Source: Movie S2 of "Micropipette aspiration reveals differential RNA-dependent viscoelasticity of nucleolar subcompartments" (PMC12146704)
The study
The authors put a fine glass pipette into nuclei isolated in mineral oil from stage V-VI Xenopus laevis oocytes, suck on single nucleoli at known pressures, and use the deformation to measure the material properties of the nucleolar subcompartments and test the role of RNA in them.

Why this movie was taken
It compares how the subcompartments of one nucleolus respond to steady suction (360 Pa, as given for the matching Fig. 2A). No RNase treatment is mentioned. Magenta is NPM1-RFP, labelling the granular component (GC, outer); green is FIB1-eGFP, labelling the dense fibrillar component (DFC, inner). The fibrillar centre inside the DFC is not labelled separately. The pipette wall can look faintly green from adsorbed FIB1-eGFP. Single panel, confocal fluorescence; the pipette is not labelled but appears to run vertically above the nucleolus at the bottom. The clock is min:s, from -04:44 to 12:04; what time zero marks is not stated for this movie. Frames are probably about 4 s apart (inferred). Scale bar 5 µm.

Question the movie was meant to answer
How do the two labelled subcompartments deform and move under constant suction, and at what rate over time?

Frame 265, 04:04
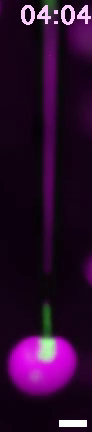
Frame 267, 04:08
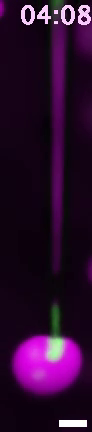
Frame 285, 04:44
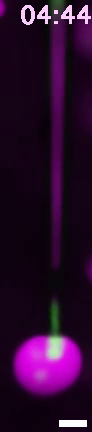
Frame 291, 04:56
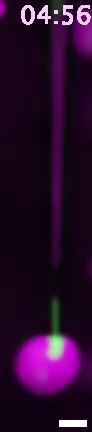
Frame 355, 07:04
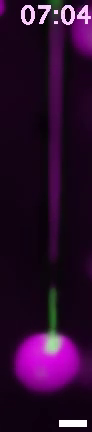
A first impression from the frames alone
Second seated DFC domain decelerates to near standstill, whereas the first accelerated and broke through under nominally equal suction. The second domain's tongue slows from about 0.04 to 0.025, 0.01, then 0.004 µm/s and ends with no resolvable advance, although DFC remains outside. The first domain crept at 0.04–0.02 µm/s and then accelerated to about 1 µm/s as its reservoir emptied. One Newtonian viscosity does not obviously give both histories. Viscoelastic DFC, a yield threshold, ageing, adhesion to glass or greater domain size could do so. Weaker suction is a serious rival because the detached GC strand also slips back late.

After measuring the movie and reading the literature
Second nucleolar core stalls where the first broke through
In one recording of one nucleolus, one dense core sucked into a glass pipette slowed, sped up and shot through, while the next slowed over nine minutes to a crawl; such slowing is already the source paper's main result, and nothing shows that the suction stayed the same.

What cannot be tested comes first. A claim about material differences needs equal suction, matched domain volume, recoil on release and a viscous model in the true bore. None is available here. The count is one nucleolus with three fibrillarin-marked tongues: two broke through and the last slowed to a crawl.

The slowing is real. With mouth drift subtracted, the last tongue falls from 0.042 µm/s to 0.020, 0.010, 0.005 and 0.0024. It is not smooth: a burst reaches 0.029 at 420-440 s, and the length jumps 0.60 µm at a focus or brightness step at frame 477. Nor is it quite a stop, although the final 0.15 µm gain lies within the paper's 0.2 µm length uncertainty. The previous tongue did not simply accelerate: it slowed from 0.035 to 0.012 before climbing to 0.27. At equal lengths up to 9 µm the two differ less than twofold; only near the first one's breakthrough, above 10 µm, do they differ tenfold or more.

The ordinary reading is strong. The paper's main claim is that untreated DFC creeps and saturates (Fig. 2H, 3B, S5B). My trackers find a plateau in Movie S5 and steady entry, 0.0050 µm/s, in RNase Movie S9. The paper ties the first tongue's speed-up to full entry of the DFC and shows late speed-up with necking. The last tongue is plausibly still in the blocked stage. This is inference: outside area looked similar at the end of both, which counts against a simple reservoir explanation, but area is not volume.

The statement that one viscosity cannot serve is only partly supported. A line fits badly (rms 0.434 µm), but square-root viscous curves (0.212, 0.216) nearly match Kelvin-Voigt (0.199), a power law does slightly better (0.196), and Kelvin-Voigt overpredicts the final slope.

Weaker suction remains a live rival. The detached GC strand halts and, in the last 50 s, retreats at 0.0068 µm/s; before that its retreat appears only after drift subtraction. The first DFC plug also slips back. The 360 Pa value belongs to Fig. 2A, which ends early in this tongue. Against this, suction is a water column, the strand lies behind the DFC, and the tongue advances while the strand falls back.

Nearest known is the source itself, PMC12146704. Left over is an unplotted contrast between successive domains, seen once, with pressure undocumented. A pressure log, size-matched domains and a release test would decide.

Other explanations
1. Lower effective suction late (about 20%; may add to the main reading). For: the strand stops, then retreats clearly in the last 50 s; the first DFC plug also slips back, and the strand shares the 420-440 s burst; the authors use a freely slipping slug to set zero pressure; 360 Pa is attached only to Fig. 2A, ending at 400 s, early in this tongue. Against: suction is a water column, so a large accidental drop is unlikely (inference); the tongue advances while the strand retreats; the strand lies behind the DFC and reports flow, not applied pressure; before frame 477 its retreat appears only after mouth-drift subtraction.
2. Last domain truly stiffer, aged, or with an FC in the mouth (about 10%). For: the paper sees plateau onset coincide with FC entry. Against: FC not resolved here; the paper's DFC-versus-time correlation is not significant.
3. Glass adhesion, debris or wetting viscous flow (about 5%). For: square-root law fits nearly as well. Against: the paper reports a nucleoplasm film and non-wetting; debris not visible here, but no DIC.
4. Drift, focus or tracking: not the main cause, since mouth drift is 0.004 µm/s or less after 160 s and subtracted, and thresholds agree. It does affect the end: +0.60 µm tongue and -0.20 µm strand steps at frame 477.

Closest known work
PMC12146704 (opened, source) is nearest: same decelerating DFC creep and same breakthrough, in this very nucleolus. What is left as new is only the uncontrolled contrast between two successive domains of one nucleolus. PMC11089468 (opened, passages): nascent rRNA as an entangled, partly solid-like gel; no suction in the passages read. PMC12289542 (opened, passages): review tabulating the source's GC and DFC values; nothing on successive domains in the passages read. Five searches gave nothing closer.

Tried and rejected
Repeated frames: none. Pipette registration from strand width: too noisy. First tip tracker failed during breakthrough, replaced. First S9 tracker failed (rms 1.3 µm), replaced by one that works (rms 0.053). 24-s matched-length windows were noisy and replaced by 50-s ones. Jeffreys gave no gain over Kelvin-Voigt. A geometry-resolved viscous model could not be run.

